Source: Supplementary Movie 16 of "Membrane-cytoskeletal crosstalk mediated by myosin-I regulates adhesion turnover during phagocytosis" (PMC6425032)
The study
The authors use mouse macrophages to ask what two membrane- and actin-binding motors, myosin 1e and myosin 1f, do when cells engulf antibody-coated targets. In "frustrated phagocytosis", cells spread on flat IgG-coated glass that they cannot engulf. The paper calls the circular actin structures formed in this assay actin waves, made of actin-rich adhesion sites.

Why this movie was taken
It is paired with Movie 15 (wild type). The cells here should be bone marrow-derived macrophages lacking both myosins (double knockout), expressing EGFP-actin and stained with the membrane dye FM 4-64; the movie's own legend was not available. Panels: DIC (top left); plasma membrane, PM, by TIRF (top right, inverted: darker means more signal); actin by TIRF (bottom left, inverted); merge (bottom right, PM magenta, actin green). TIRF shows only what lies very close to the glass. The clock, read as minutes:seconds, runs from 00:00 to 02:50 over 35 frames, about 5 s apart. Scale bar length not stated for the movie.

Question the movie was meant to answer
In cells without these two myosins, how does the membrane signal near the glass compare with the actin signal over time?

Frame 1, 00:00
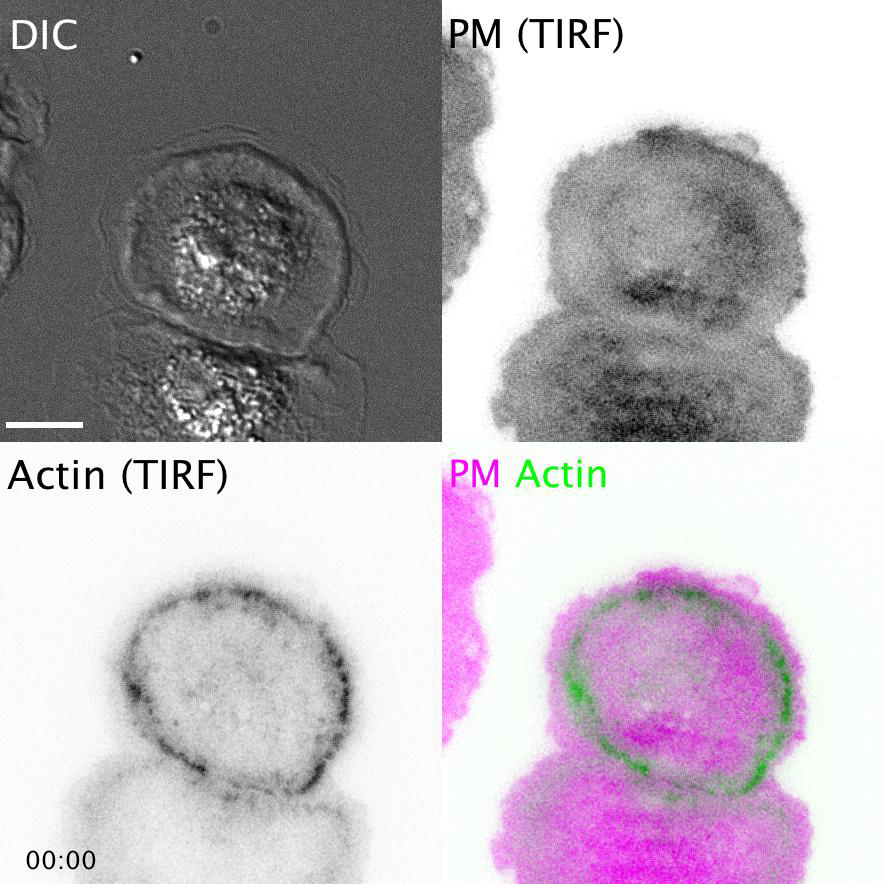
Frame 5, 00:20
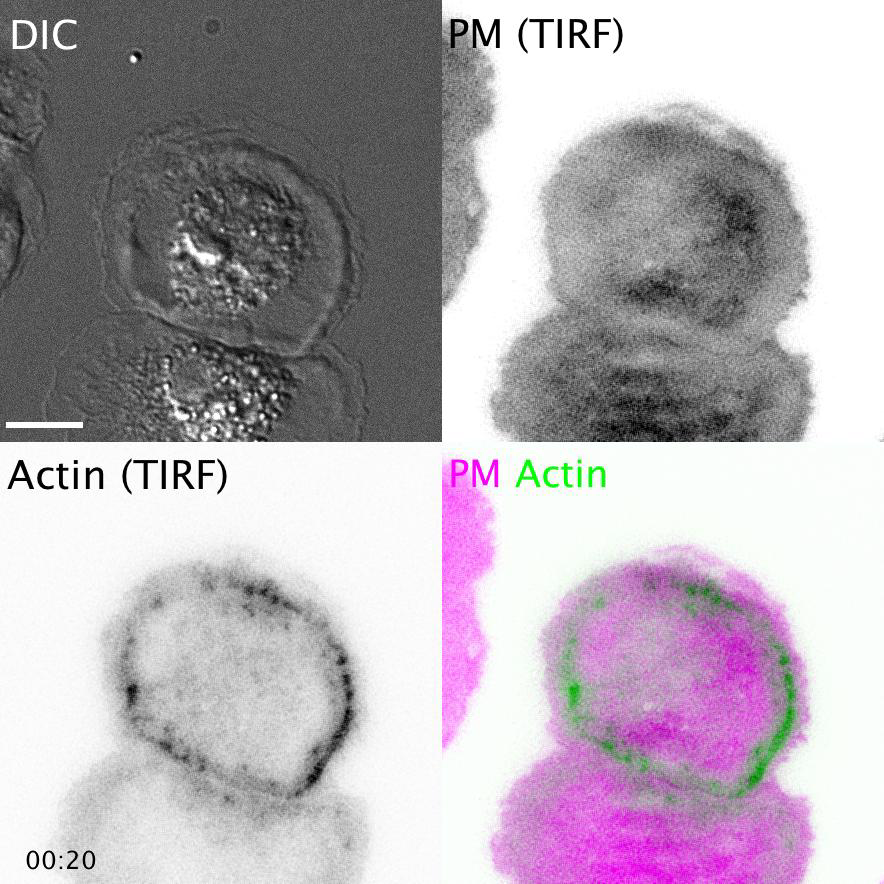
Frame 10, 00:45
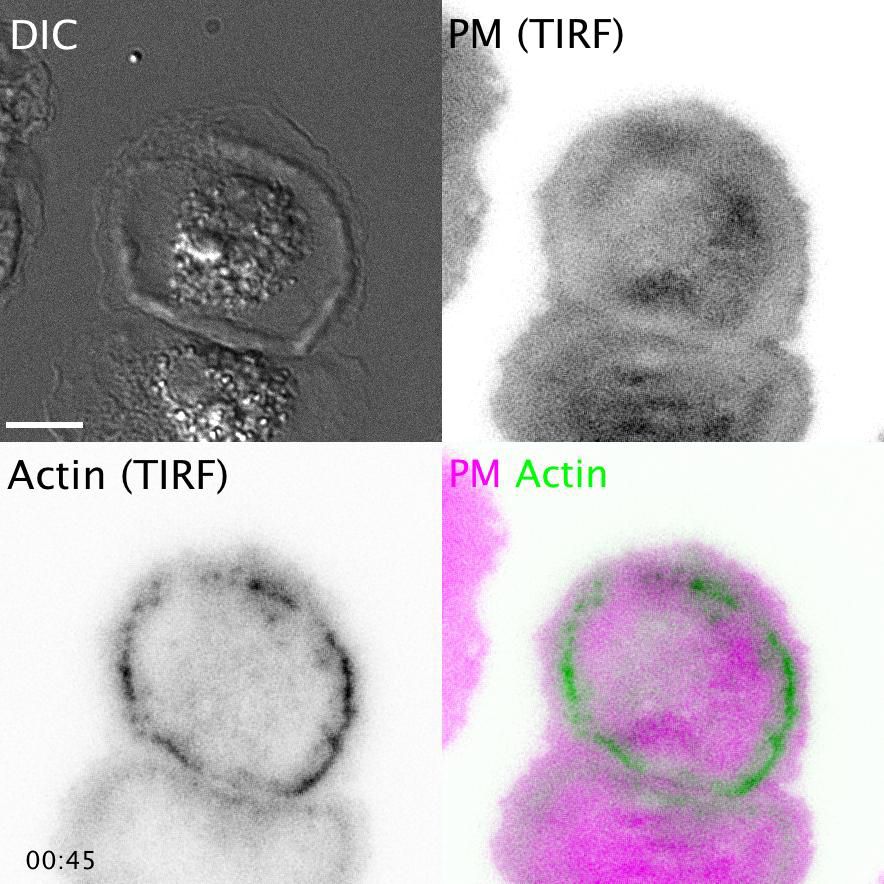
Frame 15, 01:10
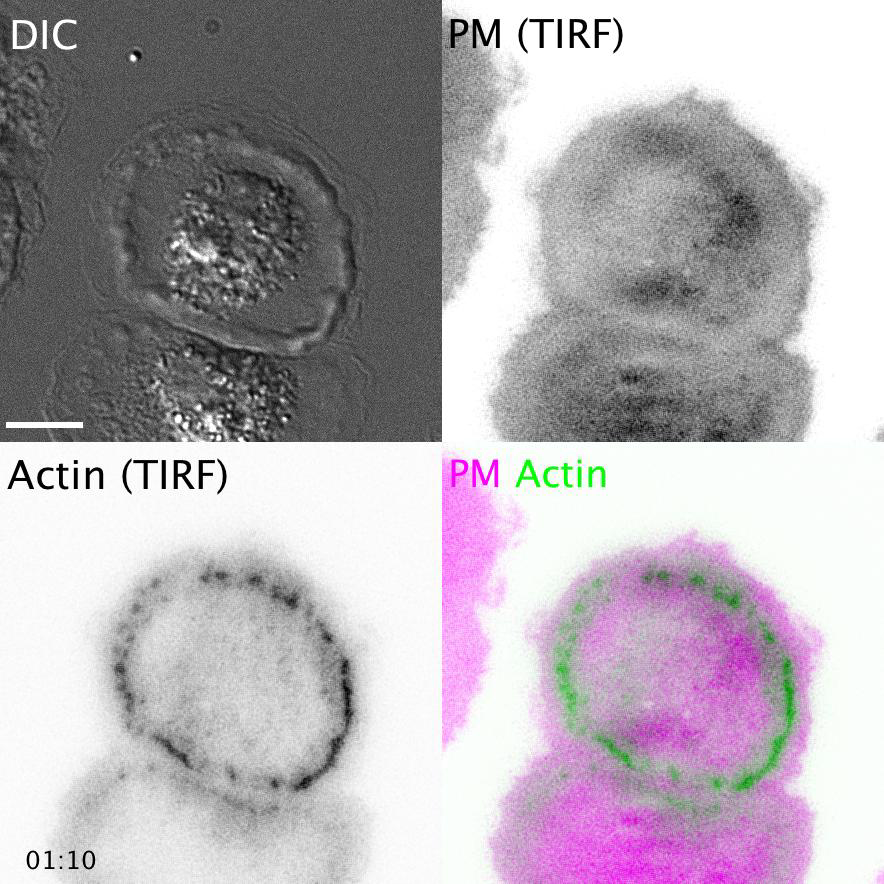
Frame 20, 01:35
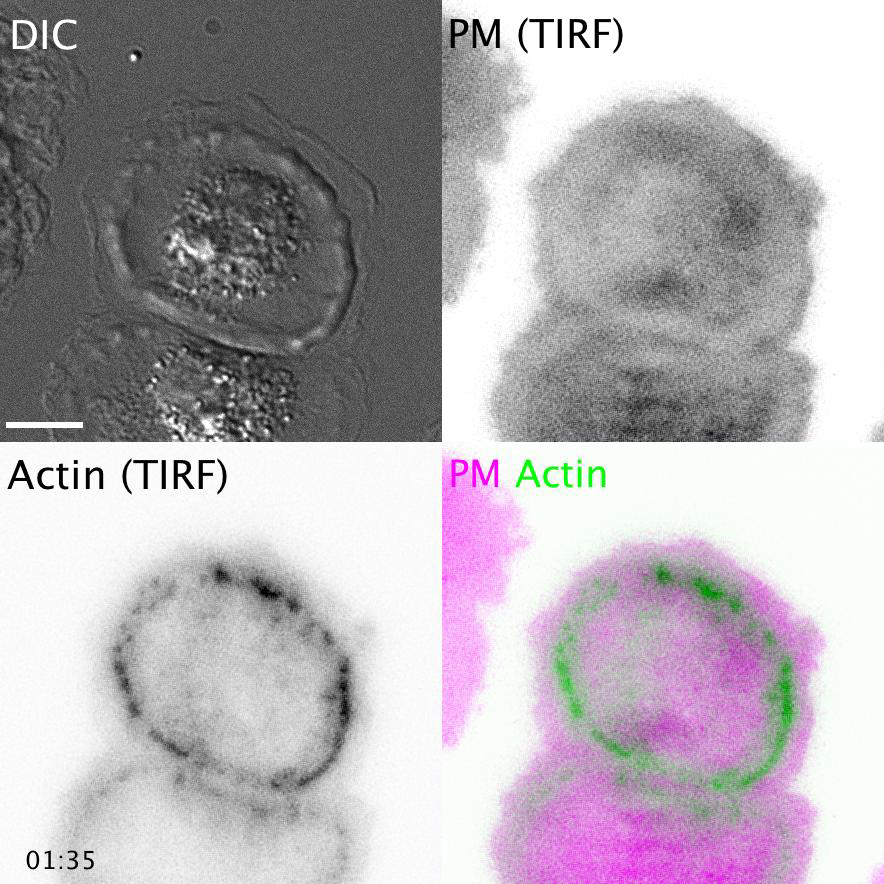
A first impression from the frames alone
A local membrane-poor band may accompany the ring on the neighbour-facing flank, and a dip may appear late at the dense arc. The frames show a pale curved FM 4-64 band roughly where the actin ring runs beside the neighbour, just outside the strong inner patch. At the dense arc a thin pale line becomes easier to see from about 02:25. My notes measured mainly the dense arc and concluded that a gap is nearly absent. If the pale band registers with actin, the double-knockout cell can still form a membrane gap, but patchily or late. That would change the reading from 'gap requires the myosins' to 'myosins set its depth, width or uniformity'. Inference: the gap may form where the ring is slow and compact. Bright patches on either side, or cell overlap, could also make the band look pale.

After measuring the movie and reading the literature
Core of pale membrane stripe ignores the actin
In one macrophage lacking two motor proteins, the darkest part of a dim strip in the membrane stain looks like a gap under the actin ring but stays put while the ring moves past it, so it is more likely a fixed imaging stripe than membrane lifted by the ring; the strip's fainter ends move partly with the ring and remain undecided.

When wild-type macrophages spread on IgG, membrane around each actin adhesion appears to lift from the glass, leaving a dim halo in TIRF. The paper reports that this is lost without myosin 1e and 1f. The first reader noticed a dim band beside the neighbour in the one knockout membrane movie and asked whether some gap survives.

The test that would settle the cause cannot be run: there is no flat field, epifluorescence image or second membrane marker. What can be tested is whether the band follows the ring. Its core does not. In 6 of 6 core columns the membrane minimum moved 2 px or less, while the ring moved more than 6 px in 5 of them. The core is nearly horizontal where the actin is tilted about 35 degrees, and belongs to a series of stripes continuing into the neighbour. The wild-type movie also has horizontal stripes. Uneven TIRF illumination is a known cause of such patterns, but here it is an inference.

Some results go the other way. Seven of 16 columns, at the ends and tail of the band, moved partly with the ring (slopes 0.33-0.91), and the neighbour's stripes are only moderately stable in two dimensions (0.52). I therefore limit the verdict to the core and leave the tail open.

After the fixed pattern is divided out, flank actin spots show no local loss (-0.0017 +/- 0.0022). The same test finds wild-type halos (-0.033), weaker at positions from 6 frames away (-0.011 to -0.015). It would miss a gap that never moved. A model that recovers an injected 15% dip finds almost no ring-locked signal on the flank.

On the right arc a shallow dip grows from about 2% to 10%, from about 00:50 rather than 02:25, and has a ring-locked component (-0.081). But the arc barely moves, the lamella is widening, and around the ring the deficit is the same 10 degrees away from the spots. The top arc, near the paper's inset, has no raw dip.

Fig. 7g appears to show this cell with the band in view, undiscussed. Text, legend and the average of 102 knockout adhesions report no lifting. One cell does not overturn that. The caution worth keeping is that raw averages on this flank give a false or at least untrustworthy deficit (-0.073), gone after correction. The idea that the myosins merely tune the gap is not supported by the band's core, and remains untested for its tail and the right arc.

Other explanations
1. Real ring-linked gap in the band core. For: near the ring, 18-36% deep. Against: 6 of 6 core columns static, offset changes sign, no punctum deficit. About 10-15%.
2. Real ring-linked gap in the tail and lower right (x = 235-315; 30-75 deg). For: partial following, slopes 0.33-0.91 in 6 columns there; spots -0.0149 +/- 0.0044, against -0.0074 at 10 deg away; lower-right dip grows to 15-20%. Against: x = 275 and 285 static; no ring-locked component at 30-70 deg (+0.014); spots at other times give -0.007 to -0.0125. About 25-30%.
3. Static real topography (folds or raised membrane at the contact). For: would also stay still. Against: stripes in WT and in the neighbour. About 20-25% for the core.
4. Bright flanking patches alone. Contributory: allowing a per-frame tilt cut the apparent ring-locked dip at 115-150 deg from -0.06 to -0.019.
5. Shallow myosin-independent dip along other arcs. For: ring-locked -0.081 right (static simulation -0.013), -0.032 left, -0.037 top; the right arc crosses the stripes, so they cannot easily make it. Against: right arc hardly moves (0.2 px net) while the lamella widens; whole-ring deficit is equal 10 deg away (-0.0158 v -0.0148) and 6 frames later (-0.0151). About 25-30%.

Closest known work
PMC6425032 (source, opened): nearest biology; appears to show the same cell and band in Fig. 7g and reports no lifting in dKO. Left as new: only the description that the band's core does not move with the ring.
PMC4550233 (opened): nearest for the explanation; conventional TIRF gives interference fringes and shadow streaks from organelles. Same kind of artefact; other cells and dyes.
PMC11236984 (abstract only): fringes hamper TIRF quantification.
PMC13142426 (opened by keyword): 2026 preprint on RAW cells lacking Myo1e/f; no FM 4-64 or lifting measurement in the passages returned.
PMC12111861 (opened by keyword): review of actin waves and ventral membrane domains; no membrane gap in a myosin knockout in the passages returned.

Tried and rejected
- Ring-locked model without tilt gave -0.06 at 115-150 deg, down to -0.019 with tilt.
- Pixelwise PM-actin correlation was negative in both genotypes (detrended medians -0.215 dKO, -0.356 WT); it does not isolate the ring.
- Raw spot averages on the flank gave -0.073 (WT raw -0.030), which vanished after fixed-pattern division. Division by the time mean also removes any real gap that never moves, so it cannot rule out a permanent one.
- The 12 px outside decoy is contaminated by the cell edge.
- Pooled slope 1.34 for x = 255-330 came from a tracking jump; replaced by a check.
- Actin shows two peaks at x = 205-245 (focal and neighbour rings); a check picked the wrong one in places, so checks tracked the inner peak by continuity.

